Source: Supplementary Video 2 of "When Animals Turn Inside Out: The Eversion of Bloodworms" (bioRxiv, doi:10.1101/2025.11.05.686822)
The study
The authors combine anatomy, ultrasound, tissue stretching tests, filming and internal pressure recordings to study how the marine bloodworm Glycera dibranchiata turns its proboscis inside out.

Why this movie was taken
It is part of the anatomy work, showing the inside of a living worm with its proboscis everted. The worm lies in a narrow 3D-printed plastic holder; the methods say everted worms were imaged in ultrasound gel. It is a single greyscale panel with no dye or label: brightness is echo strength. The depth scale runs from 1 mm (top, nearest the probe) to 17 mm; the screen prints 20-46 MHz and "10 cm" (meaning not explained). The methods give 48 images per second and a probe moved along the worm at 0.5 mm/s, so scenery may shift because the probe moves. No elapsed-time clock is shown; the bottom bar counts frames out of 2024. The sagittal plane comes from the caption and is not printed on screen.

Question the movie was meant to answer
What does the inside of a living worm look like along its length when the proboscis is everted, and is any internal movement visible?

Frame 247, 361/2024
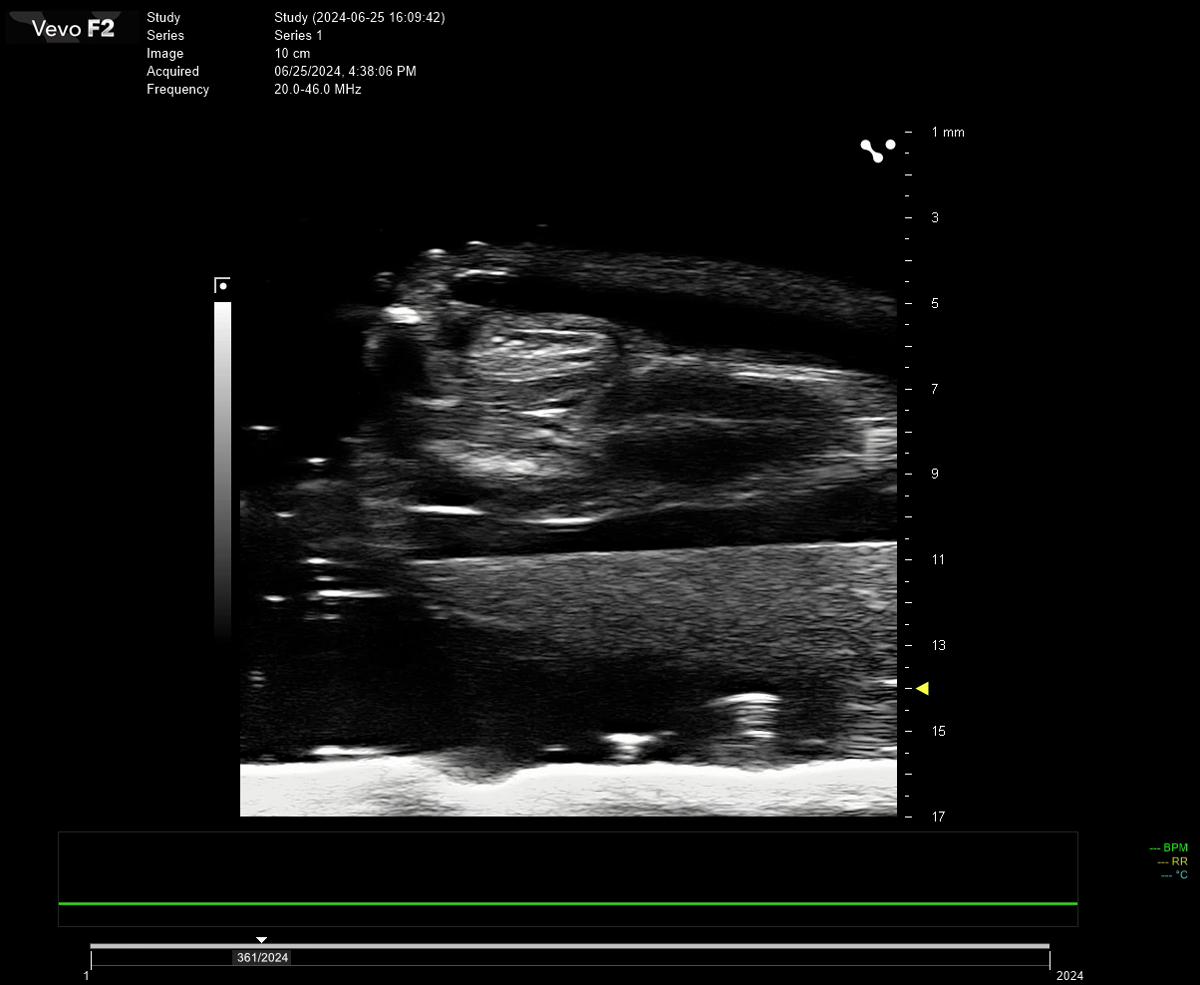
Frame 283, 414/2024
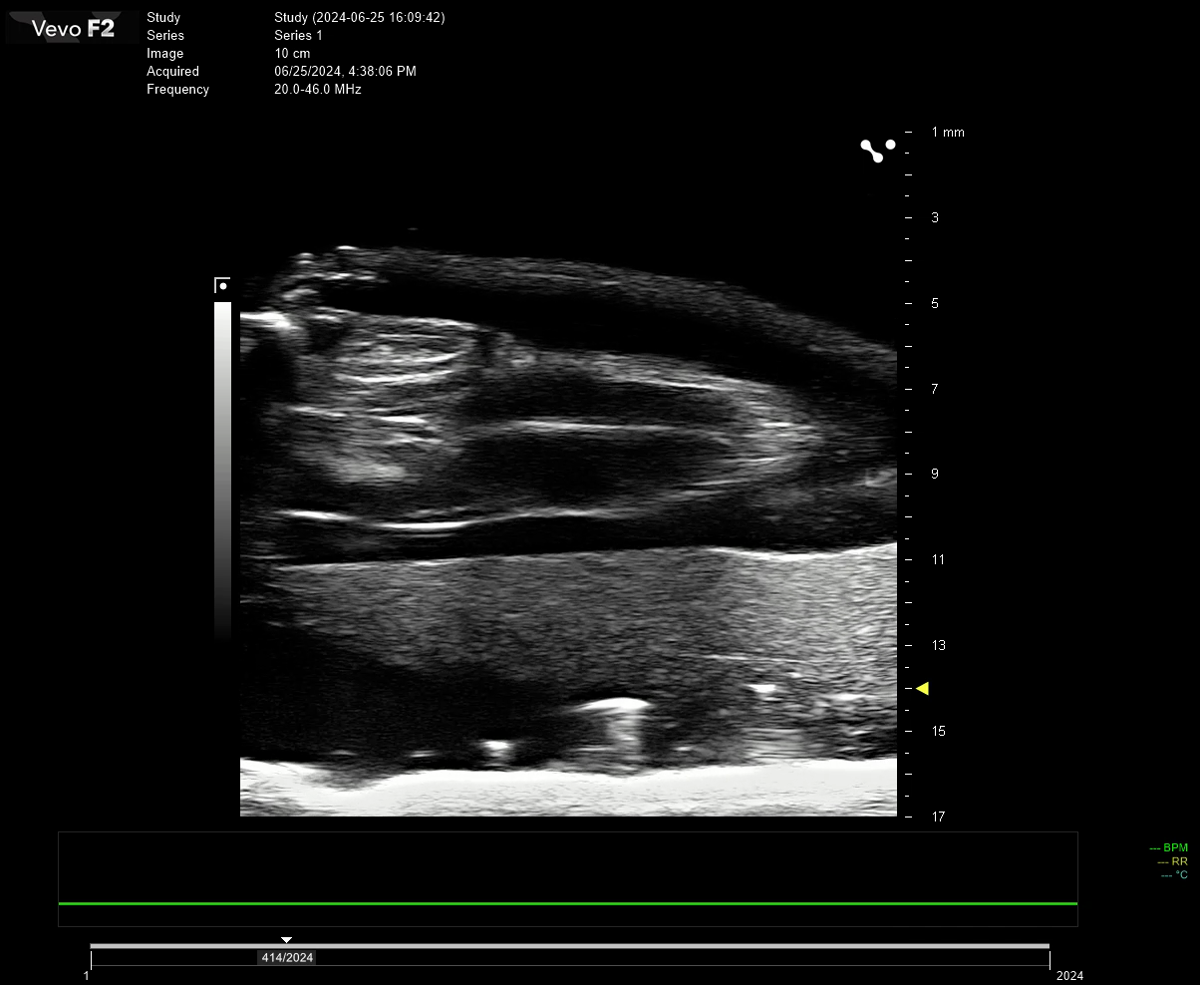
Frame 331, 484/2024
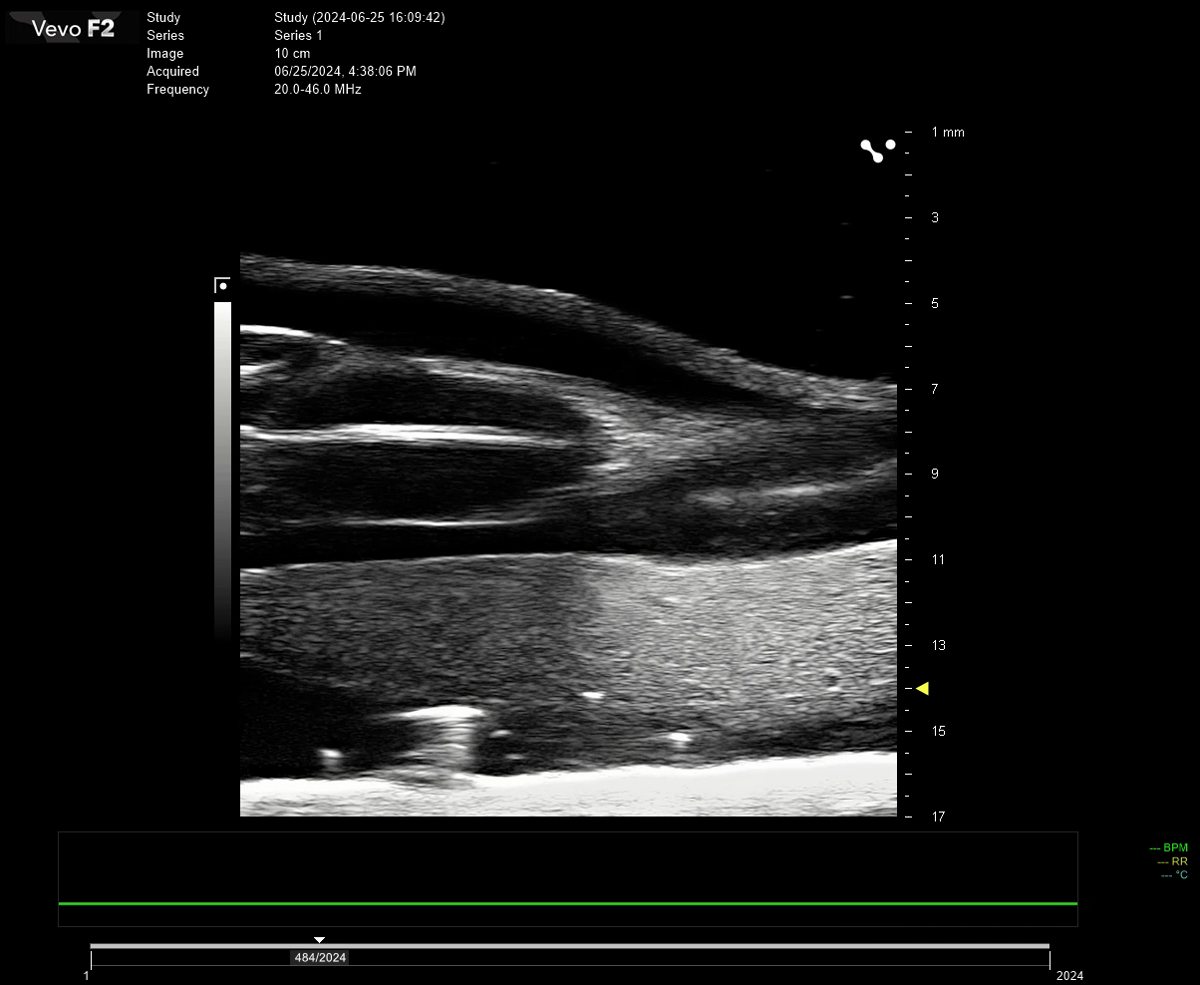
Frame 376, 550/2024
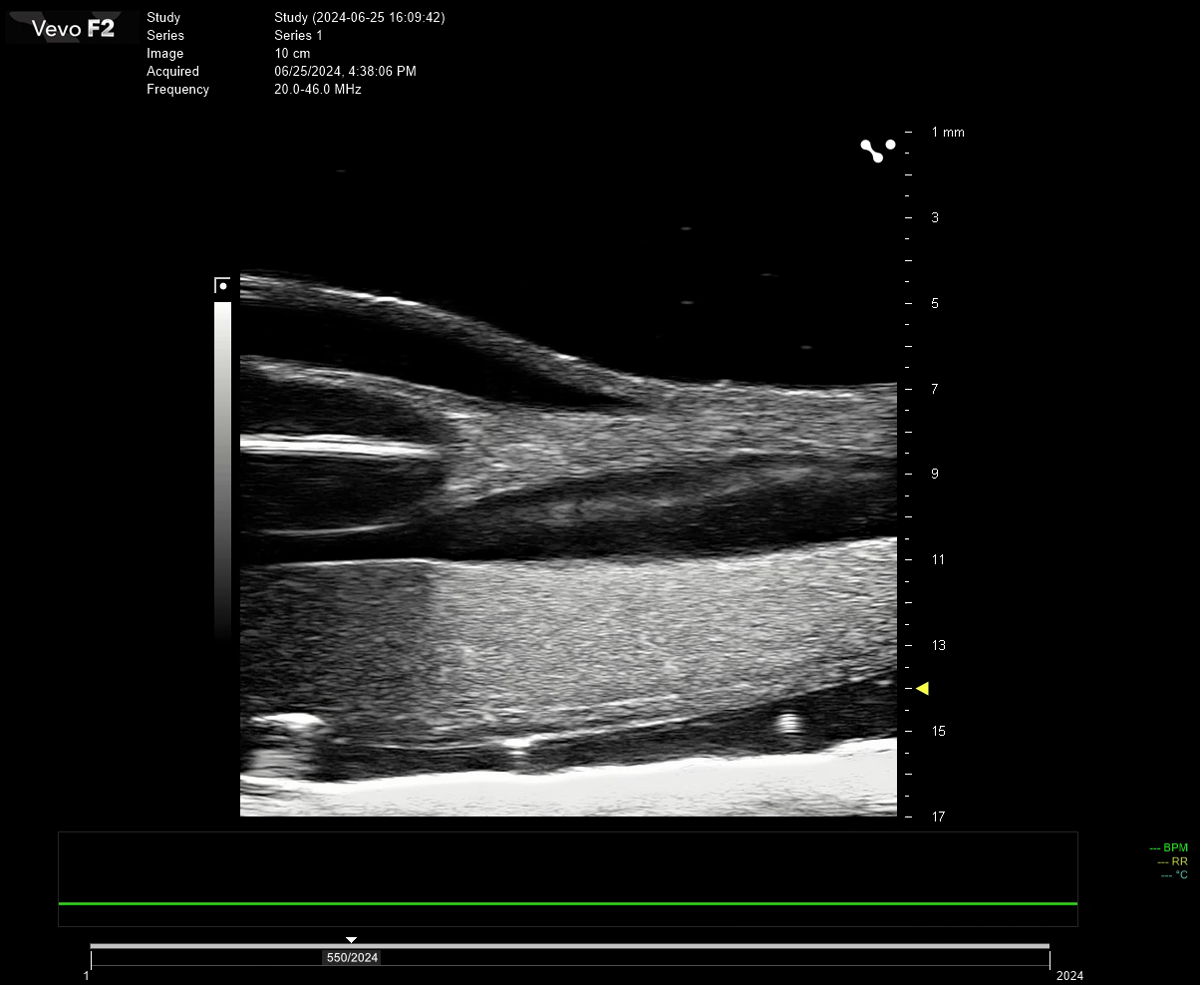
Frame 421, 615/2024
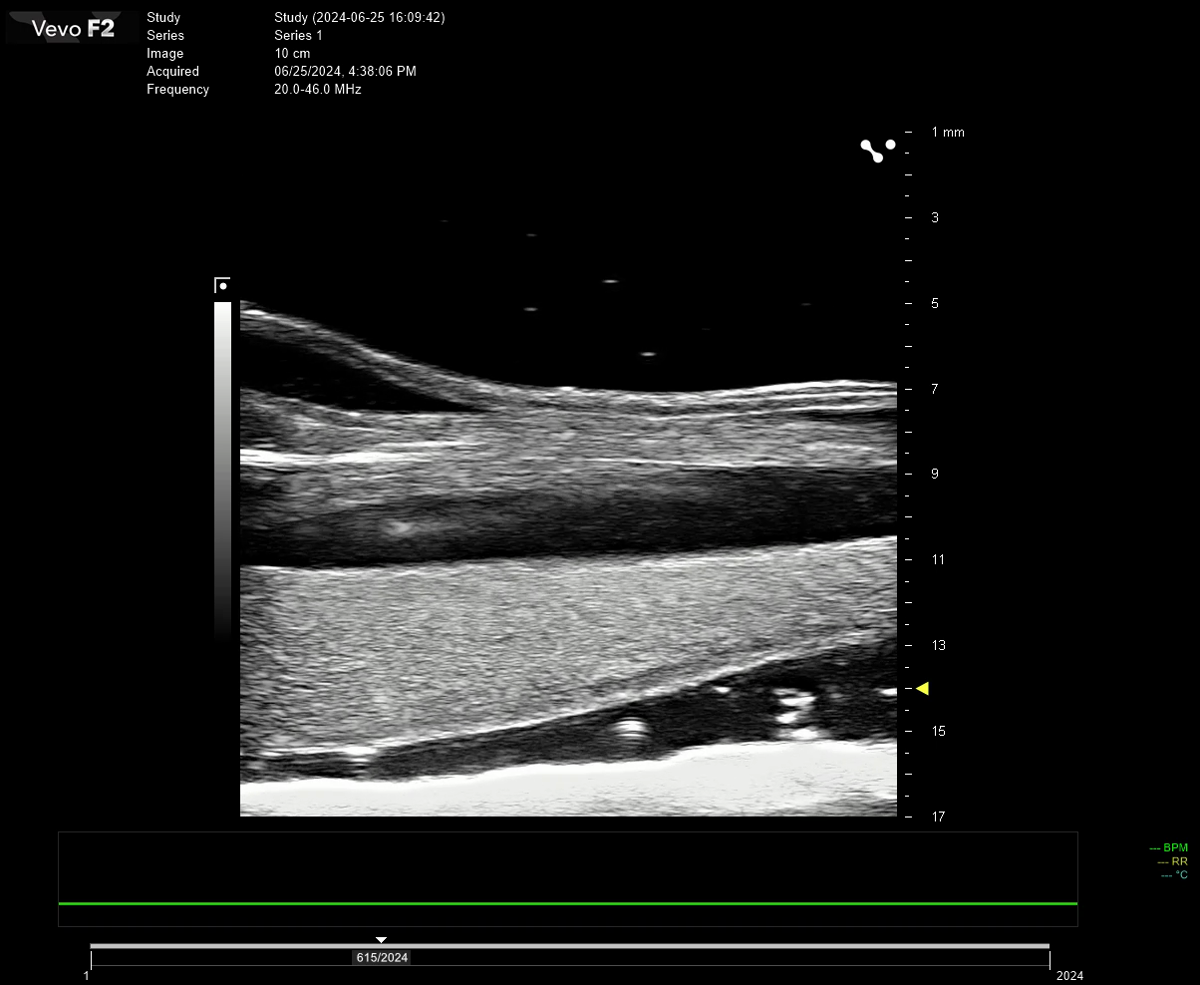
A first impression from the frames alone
A level bed of speckle with a mobile top fills much of the proboscis coelom: probably settled coelomocytes. Seen: a uniform speckled layer begins below a sharp, nearly straight upper face at about 11 mm. Its floor falls and rises with the far wall, and the layer ends in a rounded pouch. The notes recorded the top millimetre rearranging between images while the equally bright floor kept its pattern. Known: Glycera coelomic fluid carries many haemoglobin-containing cells. Inference: cells have settled and packed, with a mobile surface layer. A muscle sheet should follow its wall and keep its speckle. If correct, the everted proboscis holds a large store of cells that must be moved back or resuspended on retraction. Settling itself is not seen.

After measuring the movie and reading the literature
Settled blood layer inside an everted bloodworm proboscis
In one bloodworm lying in gel with its proboscis out, the body fluid looks separated into clear fluid over a nearly level bed of bright, probably cell-rich fluid whose upper part moves along one third of its length; the source paper already reports settling and moving fluid in such worms.

The deciding tests could not be run: nobody rolled this worm, watched one plane for minutes or counted cells. What follows rests on one worm in one scan.

A bloodworm everts its proboscis by forcing coelomic fluid forward. Here the proboscis stays out, in gel, while a probe passes along it. The reader saw a level speckled bed on its lower side, with a moving top, and took it for settled coelomocytes.

The bed is real. After registration and correction for the 2.87 degree tilt of the probe path, its upper face lies within 0.2 mm of one level in 36 of 36 one-millimetre bins, while the floor below varies by 2 mm or more. A tissue layer would follow its wall, and a screen artefact would not tilt with the scene. The fit is not perfect: the face is 0.1-0.3 mm deeper at 29-36 mm, beginning where the venom gland's shadow ends. That the probe travels horizontally is inferred.

The moving top is real but local. Speckle in the upper bed falls below a correlation of 0.5 between images about nine apart in 12 of 34 bins, all at 28-39 mm, where the floor keeps 0.85-0.91. The loss fades with depth and persists while each place is in view. In 7 of 34 bins, under the gland, the top is as stable as the floor or more so, against a bed that moves throughout.

The best account is a gravity-separated suspension: clear fluid over dense fluid, still stirred in one stretch. Cells are inferred from echo strength and from what Glycera is known to carry; gametes or other particles are not excluded. Settling was not watched and the face did not measurably fall. A single plane gives no volume, so the proposed large cell store is untested. What drives the motion is unknown: no rhythm was found (p=0.68, with a detected control), which does not exclude weak, fast or steady flow.

Video 1, a retracted worm, shows no comparable level face inside the body in 34 of 34 sampled frames; the detector's first hits there traced the holder. It is a different session and state, so only a contrast.

The source paper has already said most of this: hemolymph settled after five minutes in gel, Fig. 3e shows it, and speckle motion in Videos 1-2 is called active pumping. Figs 1, 2, 5 and 7 do not show this bed. Left over are the measured level and the finding that motion is confined to part of the bed. Searches found no closer case. This is a tidy check of a known event rather than a new finding.

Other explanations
1. Muscle sheet (about 7%): against, the face ignores its wall and the top renews its speckle in 12 of 34 bins; for, speckle holds like tissue in most other bins.
2. Ultrasound artefact for the whole bed (about 3%): against, it tilts with the scene and ends at the pouch, and gel at the same depth is dark. The brightness step at 27 mm, and perhaps the level step and the stillness under the gland, are likely shadow or clutter effects.
3. Other particles (gametes, swallowed material; about 10%): echo alone cannot exclude them.
Cause of motion, separate from settling: the authors' 'active pumping' cannot be told from passive stirring or wall movement. A periodicity test found none (60 time points, p=0.68); an injected oscillation of 1.5 sd at 8 kept frames was found (p=0.003). It is blind to weaker, faster or steady flow. Small offsets of up to about 1 px in the top layer did not grow with lag.

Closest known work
Nearest: source preprint 10.1101/2025.11.05.686822 (opened, passages and figures). Same: settling in gel, bright level layer, speckle motion in this very video. Different: no measurement, hemolymph rather than cells, motion read as pumping. Left as new: only the measured level and the local, top-only motion.
PMC13241245 (opened, passages): micro-CT of the fixed Glycera tridactyla pharynx; eversion by coelomic pressure; retrieved passages had nothing on settled cells. It cites Murphy and Dorgan 2011 on pumping of coelomic fluid in the pharynx of Hemipodus (not opened).
PMC9229591 (opened, passages): human red cells settle in a horizontal syringe within 11 minutes; same physics, outside an animal.
PMC4202326 (title and opening only): Glycera venom glands.
Eight searches found no ultrasound of cell settling in an annelid; older non-open literature was not reachable.

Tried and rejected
Fixed-depth artefact: rejected by in-image tilt.
Perfectly flat face: rejected, 0.1-0.3 mm dip at x=29-36 mm.
Mobile top along the whole bed: rejected, 12 of 34 bins.
Fall of the face during the scan: none measurable.
Net flow: sub-pixel to 1 px offsets not growing with lag; not claimed.
Pulsation: not found, p=0.68; the control was.
Temporal burst: rejected, mobility stays with place.
Shading streaks as the reason for stillness under the gland: it survives high-pass filtering, but clutter is not excluded.
Level face in Video 1: first detector run flagged 12 of 34 frames; drawn out as the holder. An earlier column profile there was cut off by its fixed row limits and is not relied on.
Second level face in the trunk at about 7 mm: tracing inconsistent and it slopes by eye. Speckle loss in the trunk's dark zone (0.12) is no different from the gel noise floor (0.17).

